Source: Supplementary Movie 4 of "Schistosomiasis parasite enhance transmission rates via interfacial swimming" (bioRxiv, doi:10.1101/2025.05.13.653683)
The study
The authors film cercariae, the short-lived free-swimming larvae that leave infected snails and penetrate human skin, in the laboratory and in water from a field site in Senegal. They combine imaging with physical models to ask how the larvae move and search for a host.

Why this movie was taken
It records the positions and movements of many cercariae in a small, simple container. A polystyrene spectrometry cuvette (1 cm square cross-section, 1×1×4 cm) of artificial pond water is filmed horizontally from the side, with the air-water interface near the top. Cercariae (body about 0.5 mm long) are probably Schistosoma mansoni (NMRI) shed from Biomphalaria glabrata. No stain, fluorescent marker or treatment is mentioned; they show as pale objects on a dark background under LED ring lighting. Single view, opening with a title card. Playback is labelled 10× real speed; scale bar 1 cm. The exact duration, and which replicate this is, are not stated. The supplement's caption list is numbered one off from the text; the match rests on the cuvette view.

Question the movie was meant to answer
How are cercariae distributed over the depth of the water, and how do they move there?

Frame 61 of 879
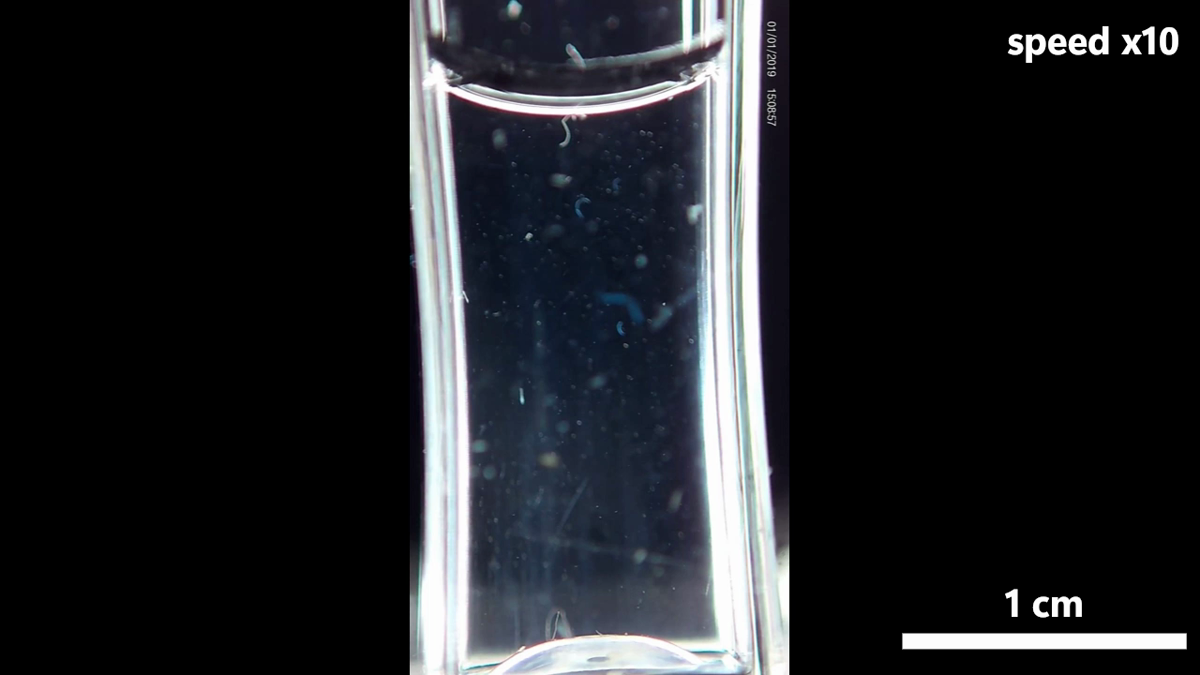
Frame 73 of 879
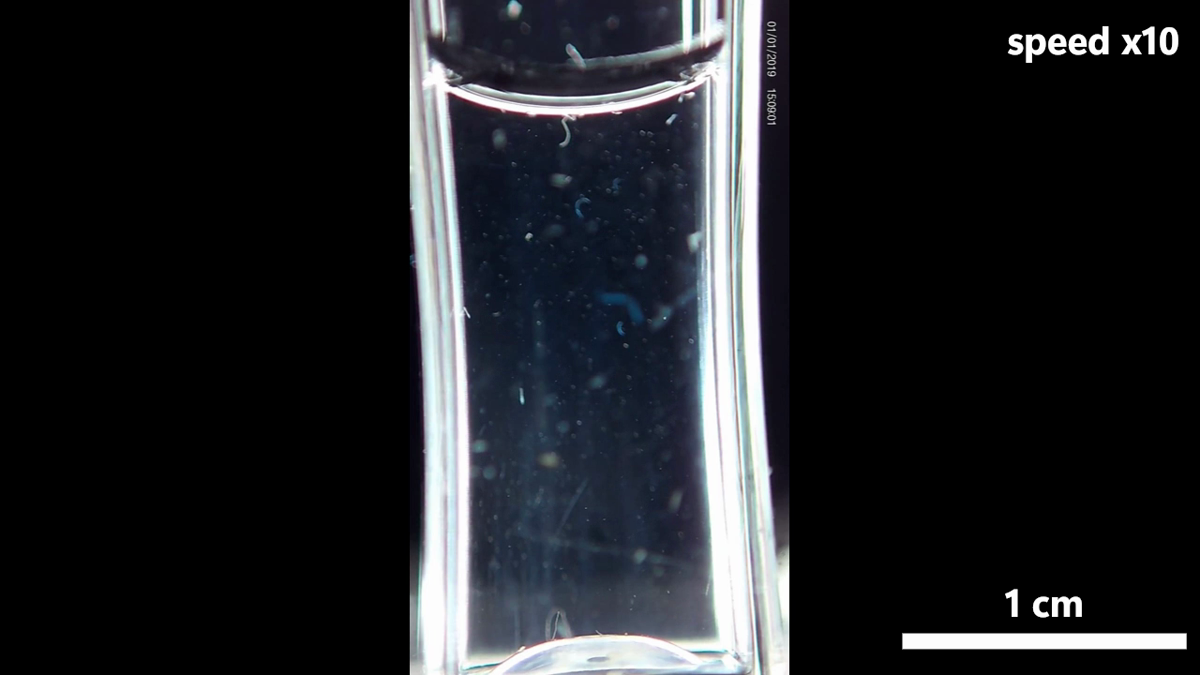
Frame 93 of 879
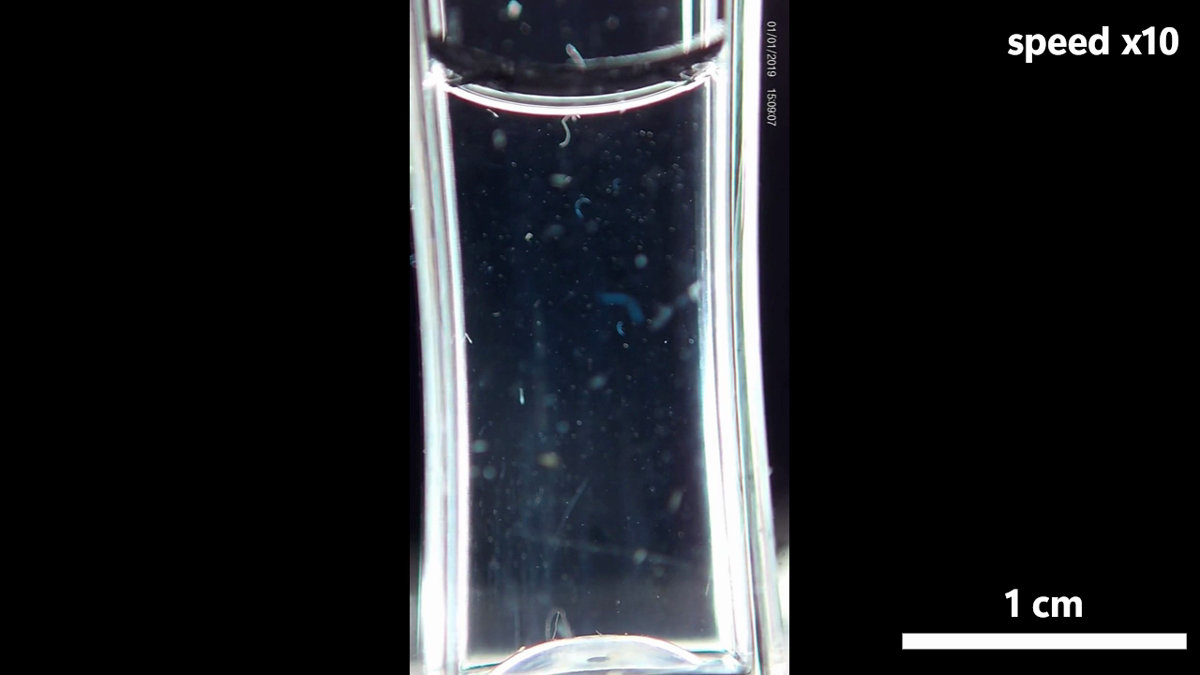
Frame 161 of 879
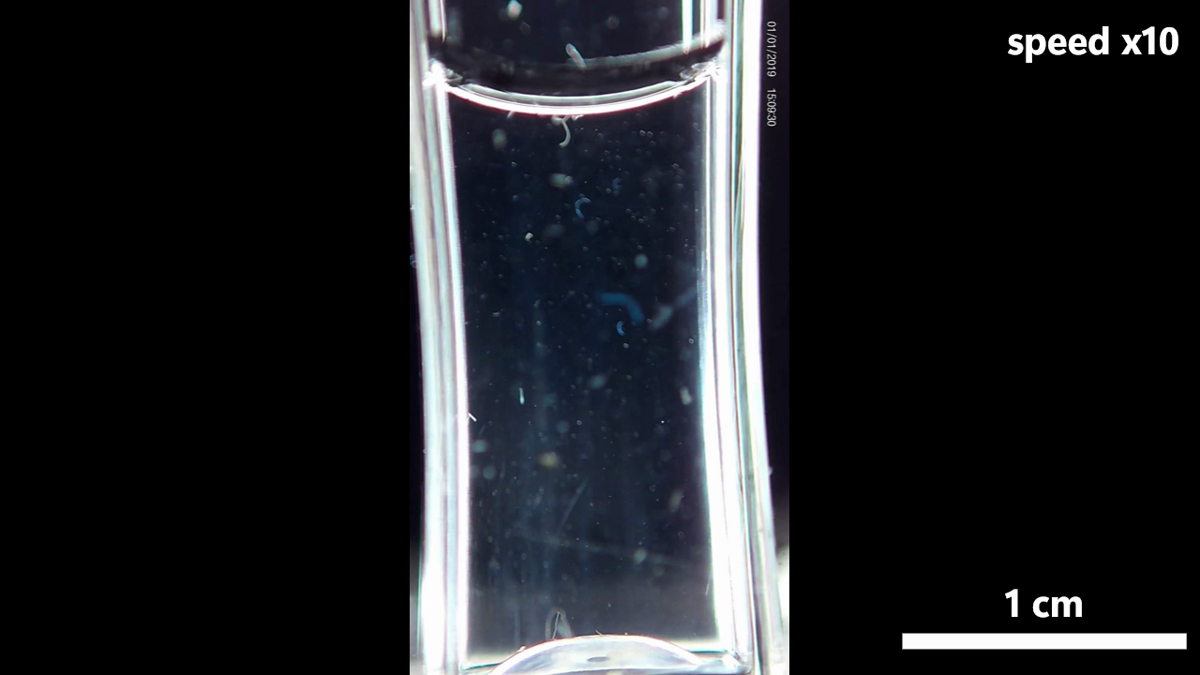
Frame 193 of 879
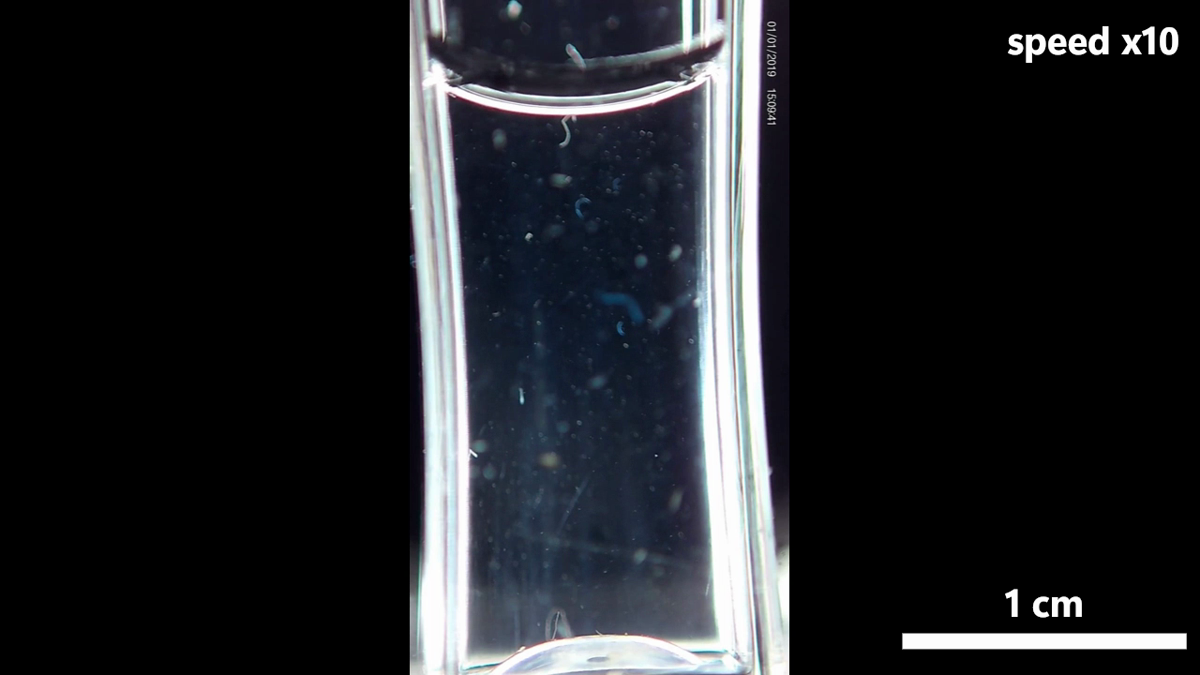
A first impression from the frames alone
Surface-biased population kept up by continual exchange, with larvae moving and not parked. Seen: about four larva-sized bodies on average lie within about 2 mm of the meniscus and about one lies deeper. Surface bodies run sideways in both directions, tilt and slip down, and roughly ten arrivals (climbs and loop returns) can be picked out in the 272 s on the clock. Inference: the surface layer is a dynamic steady state in which each larva stays very roughly one to two minutes, with losses by quiet sinking balanced by powered returns. For a parasite that needs skin entering through the surface, this would hold larvae in a two-dimensional search layer and replace those that rest. Larvae could also be trapped simply because upward swimmers run into a boundary.

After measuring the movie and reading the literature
Surface larvae slip down only briefly
In one small water column, schistosome larvae gather just under the surface and keep moving there, and the 38 downward slips that could be followed from the surface were short, while a balanced exchange with deeper water was not shown.

A schistosome larva must meet skin within hours, so it matters whether larvae stay at the surface or only pass through. The first reader proposed a surface layer renewed by continual exchange.

The layer is there. Without a motionless object at the meniscus, 3.9 bodies per frame lie above 2 mm and 1.07 deeper, with 76% of detections within 1 mm. This rests on the bright top quarter millimetre: without it only 48% lie above 2 mm. Surface larvae run both ways (12 tracks right, 5 left) at about 0.8 mm/s, tilt and slip.

Exchange occurs, but balance is not shown. I read about nine returns through 2 mm and about five departures, two by U-shaped swims and three by slow sinking near walls where the start was not tracked. The surface count rose from 2.5 to about 4.5 during the movie. The one-to-two-minute stay follows only if balance is assumed.

Most losses from the surface are small. Of 38 tracked slips, the median was 3.3 s and the longest 8 s; none reached 2 mm. Twenty-one ended with the track and 16 were small enough to be tilting. A check for bodies that went on sinking found 4 of 34 after 4 s and none after 8 s, while it found 27 of 29 within bouts. An earlier check for recovery nearby was no better than chance and is dropped.

A model with no surface behaviour keeps 93-96% of larvae within 1 mm if pauses average 3.3 s, and 6-23% if they last 30 s. Short pauses plus a closed top would therefore be enough for the excess. Whether they are its cause is untested: there is no lid control, and no larva could be followed through the glare.

The water turns in one roll at up to 0.21 mm/s, as fast as larvae sink. Visible specks circulate and do not collect, so flow is an unlikely cause, but it affects deep sinking speeds. A similar roll appears in movie 5.

The paper reports the accumulation, the sideways swimming and short surface sinks, with a 2.7 s median and about 8 s maximum. Its setup shows light from below and the side. It gives, in what I read, no exchange rate. Its thin-cuvette trace includes a sink of about a minute, and five of my six deep sinks lasted 9-87 s. That surface contact shortens rest remains a weak lead from one movie. The finding is mainly the paper's own.

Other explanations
1. Balanced exchange by quiet sinking and powered return. For: about 9 returns, 3 slow sinks among about 5 departures, hidden wall zones. Against: rising count; 0 of 38 tracked surface slips reach 2 mm. 0.3.
2. Mere boundary collision: enough for the excess if pauses are short, not for sustained sideways motion; compatible with the best reading. The lid test cannot be run. 0.5 as sufficient cause of the excess.
3. Convection collects larvae: a roll as fast as sinking exists, but visible specks circulate and climbs reach 1 mm/s; the top 1-2 mm was not mapped. 0.05 as main cause. It probably alters deep sinking (0.26 mm/s in downflow at right, 0.14 at left).
4. Light attraction: figs 1B and S4 show LED rings below and at the side, so light from above is unlikely to be the cue if this movie used that setup. 0.08.
5. Counting artefact: the static object adds about 0.4 and glare hides some bodies; 0.05 that it makes the excess.

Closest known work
Nearest: the source preprint 10.1101/2025.05.13.653683 (opened): same accumulation, motion, brief sinks. Left as new: only an unbalanced count of returns and departures in one movie, and the roll's speed in this cuvette.
PMC2632657 (opened, passages): S. mansoni swimming categories by video; no surface residence in the passages read.
PMC7493345 (opened, passages): Trichobilharzia szidati drawn to light and inferred to concentrate in surface water by day; other species and cause. It cites Brachs and Haas 2008 on S. mansoni swimming, not opened.
PMC10336373 (abstract only): swim-and-sink in copepods.
Seven searches showed no paper on turnover of a cercarial surface layer in the open collection; older and closed work not reached.

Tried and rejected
Recovery test "a body shallower nearby within 2 s": 29 of 37 slips, but chance gives 71%, so it is no evidence and is withdrawn; replaced by the extrapolation test. Reflection as source of the paired climbers: rejected by the independent pause. Slower, pinned sinking near the surface (0.044 mm/s): withdrawn, since tilting moves the centroid and bouts give 0.13 mm/s. Rightward drift of slipping larvae: median near 0. Movie 2 gives only 40-43% within 1 mm, below the paper's 86%; crowded larvae merge and moving specks count, so only its steep density step (489 then 150 detections per mm in one view, 550 then 121 in the other) is used.

